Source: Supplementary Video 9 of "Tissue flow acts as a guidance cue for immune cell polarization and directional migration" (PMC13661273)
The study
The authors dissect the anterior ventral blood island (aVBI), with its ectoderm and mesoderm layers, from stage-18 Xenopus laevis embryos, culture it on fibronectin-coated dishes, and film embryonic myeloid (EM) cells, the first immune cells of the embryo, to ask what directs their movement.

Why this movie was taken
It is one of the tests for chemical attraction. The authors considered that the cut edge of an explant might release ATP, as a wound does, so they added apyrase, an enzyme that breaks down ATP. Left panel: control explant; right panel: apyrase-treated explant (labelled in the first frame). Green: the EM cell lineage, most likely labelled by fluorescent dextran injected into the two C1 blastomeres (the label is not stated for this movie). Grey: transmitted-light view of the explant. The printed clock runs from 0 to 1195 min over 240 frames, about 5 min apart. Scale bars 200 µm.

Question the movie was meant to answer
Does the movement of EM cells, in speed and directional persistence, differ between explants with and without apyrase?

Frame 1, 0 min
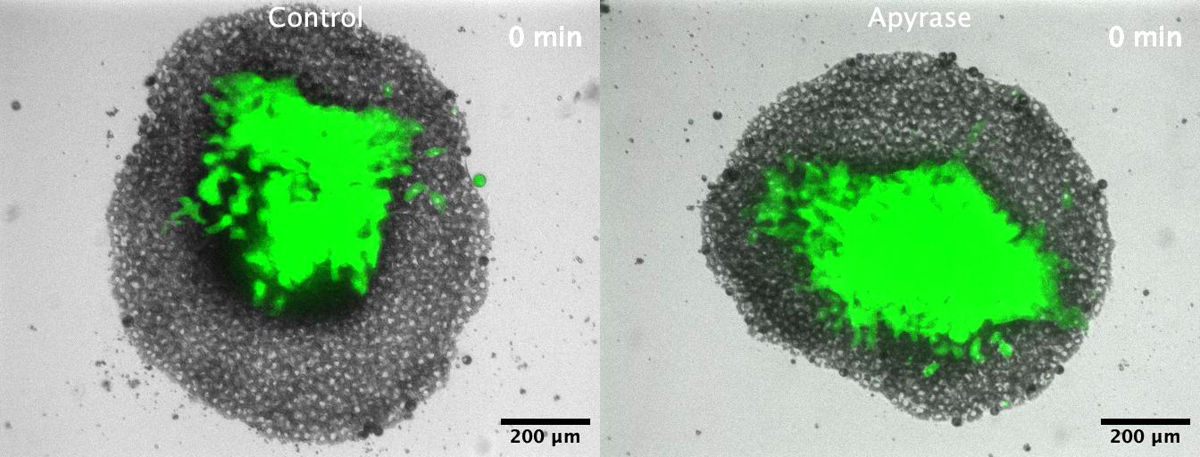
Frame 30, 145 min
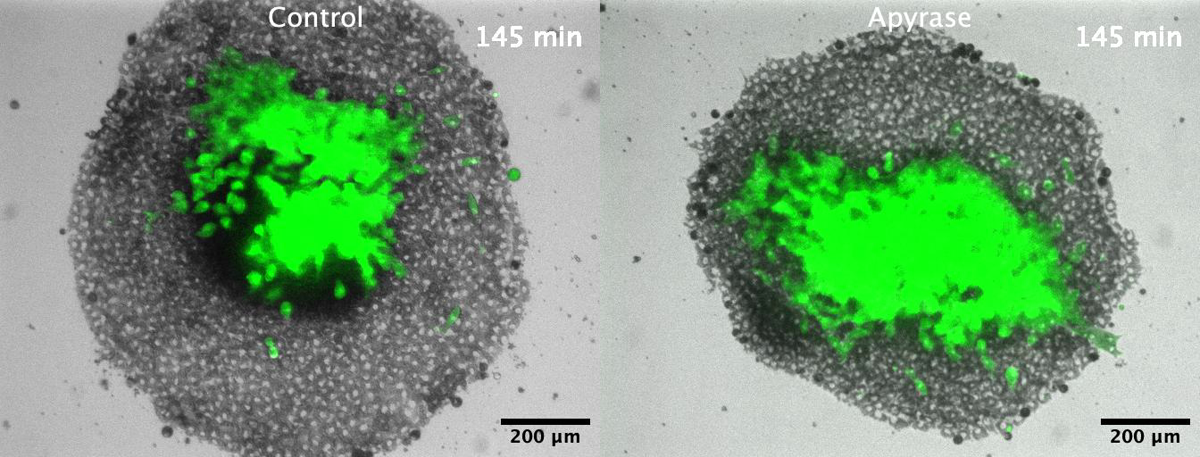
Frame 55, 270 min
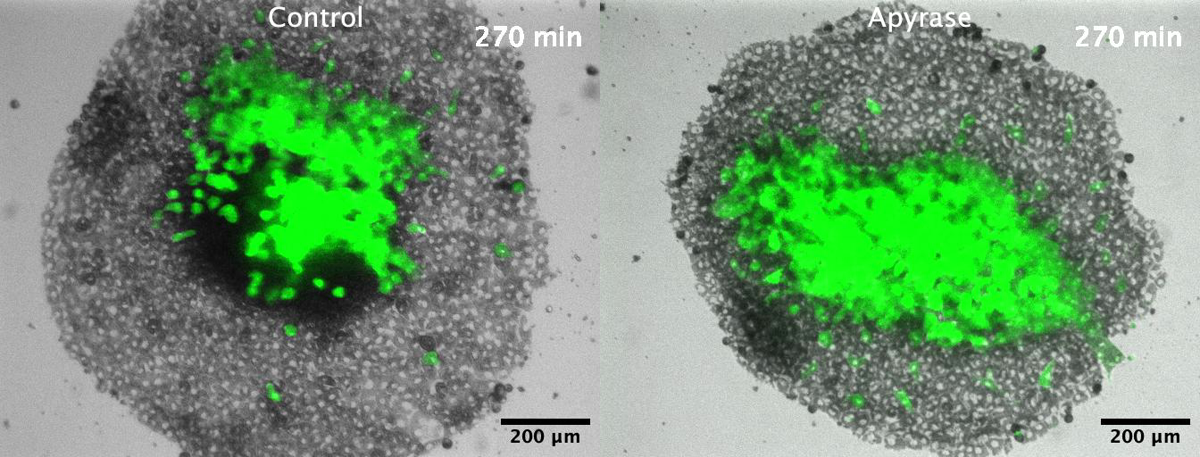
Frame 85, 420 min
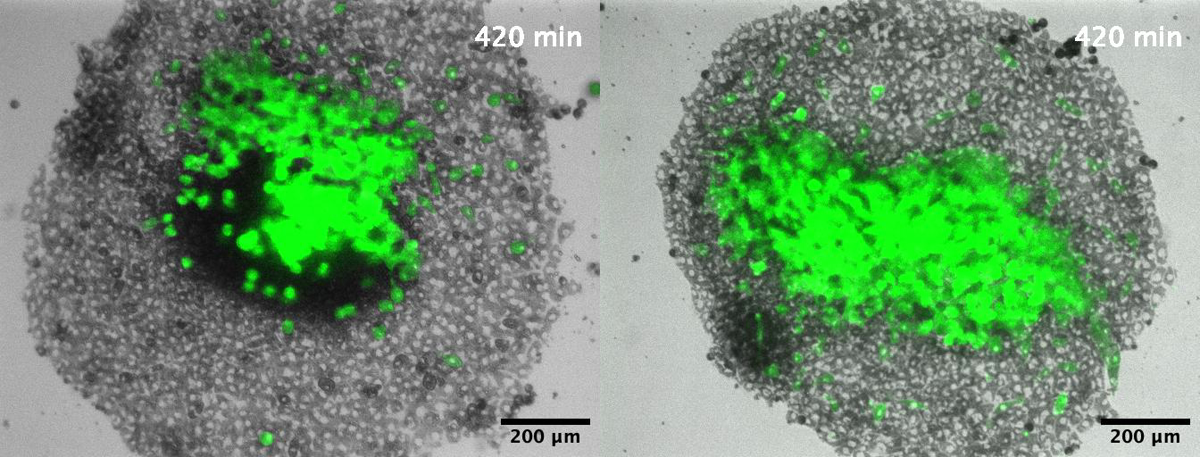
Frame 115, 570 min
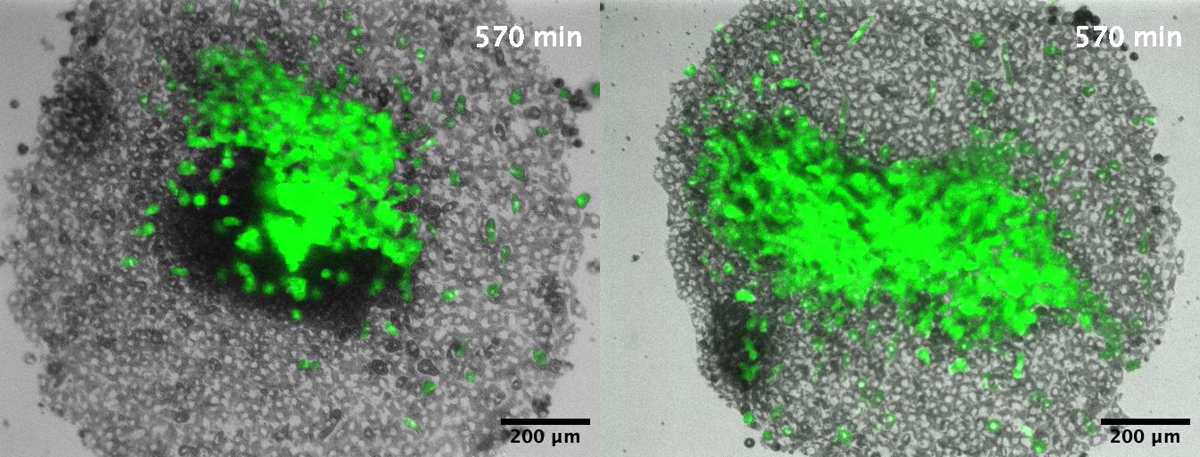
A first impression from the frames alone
Edge arrival starts at about the same clock time in both explants despite different starting distances. Seen: the treated mass starts very close to one flank, while much of the control margin is farther from its mass. Sustained appearance of labelled cells at the edge nevertheless begins at about 600 min in one and about 620 min in the other. Inference: at the measured mean speed of about 0.6 µm/min, some treated cells could have crossed the short gap hours earlier, so transit time alone does not explain the delay. EM cells may gain the ability to enter the edge zone at a developmental stage, or the margin may become permissive or sticky when spreading slows. Exceptions are a labelled cell outside the control margin from 0 min, probably shed, and the early treated projection.

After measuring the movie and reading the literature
Immune cells fill an advancing tissue edge late
In a few frog embryo explants, immune cells filled the nearby tissue edge only after about eight to twelve hours of filming, and tracked cells gained little on the outward-moving edge before then; whether this or a timed change in the cells causes the delay is untested.

The claim that cells reach both edges at the same time despite different distances does not hold up. Only 1 of 12 control sectors shows sustained arrival before the edge leaves the field, at about 480 min. The flanks that receive cells have similar gaps, 104-117 um in the control and 93-114 um in the treated explant. Within the treated explant arrival rises with distance (8 sectors, rho 0.74, p=0.035), though three of these belong to the early projection. Distant control flanks stay empty while seen.

What is real is late filling of the treated edge. Outside the projection, sectors fill at 510-660 min (5 sectors), and cells in the outer 30 um rise from 2.6 per frame at 500-550 min to 13.1 at 650-700. The first reader's transit argument left out that the edge moves. Treated cells travel at 0.44-0.70 um/min, but mean approach to the edge lies between -0.22 and +0.03 um/min in all 16 bins before 550 min, while the edge advances at 0.20-0.42.

A receding edge is therefore the best explanation, but its causal role is untested. I did not measure ectoderm speed beside the cells. One result speaks against simple catch-up: the density front moves toward the edge from 350 to 600 min, yet mean approach of tracked cells is negative in all 8 bins from 300 to 550 min. A few faster cells, or new emergence, may carry the front. In Video 10 anti-CSF1R, filling also occurs while spreading quickens.

Late filling recurs in both Video 10 explants, at about 500-700 min although cells start nearby. In Video 1 it follows donor age: stage 21 at about 600 min, stage 19 at about 800, and stage 14-15 at best starting at 1200. That is compatible with timed competence, but there is one explant per stage, sizes differ and emergence itself is stage-dependent, as the paper reports. The stage-21 explant and the Video 12 control have cells 30-45 um from the edge early, against a general exclusion band. Video 12 does not repeat the delay.

The nearest known paper opened is the source itself. Its text reports speed, persistence, emergence and velocity profiles; the passages read give no edge-filling time. None of its figures could be viewed, including the one for apyrase.

What remains is modest: delayed edge filling in three explants of Videos 9 and 10, with compatible stage order in Video 1. Heterochronic explants, with EM and ectoderm velocity measured near the edge, would decide the cause.

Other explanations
1. Timed EM competence, about 0.2. For: in Video 10 control the nearest cells start at 42-56 um, yet the 15-30 um band is 0-19 per mm2 to 400 min, then 58 (500), 119 (600), 258 (700); anti-CSF1R 8 (400), 16 (500), 58 (600), 171 (700). Outward speed at 40-60 um in the control is 0.09-0.25 before 450 min and 0.42 at 450-550. Video 1: stage 21 fills at about 600 min (221 per mm2), stage 19 at about 800 (175), stage 14-15 only 51 at 1100 and 116 at 1200. Against: one explant per stage, different sizes; younger cells also emerge later (reported); outward speed falls back to 0.15 at 550-650 in Video 10 control and anti-CSF1R has no such step (0.10 at 450-550, 0.17 at 550-650).
2. Permissive or sticky margin, about 0.15. For: accumulation at the edge. Against: no slowing before filling in Video 10 anti-CSF1R; edge age alone predicts one time in Video 1, not seen.
3. Distance-limited transit and emergence, about 0.15. For: treated sectors rho 0.74 (n=8, p=0.035; five without the projection keep the trend); far control flanks stay empty. Against or unclear: Video 10 control rho 0.51 (n=8, p=0.19), anti-CSF1R -0.02 (n=12, p=0.95); Video 12 control 0.30 (n=5, p=0.62).
4. The 600 versus 620 min match is chance plus cropping and shed cells: likely for the match, not for the late treated filling.

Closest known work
PMC13661273 (source; the only paper opened, in passages) is the nearest. Same explants, flow guidance, radial velocity profiles, stage-dependent emergence. Left as new in what was read: the time course of edge filling and its relation to starting gap.
Abstracts only, not opened: PMC13607135 and PMC12269089 (Xenopus primitive myeloid cells; metabolism, Prdx6); PMC8735623 and PMC9194793 (Drosophila macrophage programmes that aid tissue invasion, similar idea of entry ability, no receding edge). PMC9271085, search result only: cites work on cell division and tissue tension in macrophage infiltration.

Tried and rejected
First mask caught debris and clock text, replaced. First detection run gave no output, rerun faster. Edge slowing as a general trigger: rejected. A common arrival time: sector arrivals spread over 520-900 min in Video 10 control and 600-940 in anti-CSF1R, apart from one at 80. Video 12 sectors: control 0-510, heparanase 240-315, PTX 0 and 495 min; different treatments and an unknown clock start. By eye the Video 12 control has cells outside by 395 min, but the mask count gives none outside, probably because shed clumps are included in the mask. Video 1 carries an early edge baseline of about 50-80 per mm2, from debris or shed label. Tracks are short (median 13 frames).

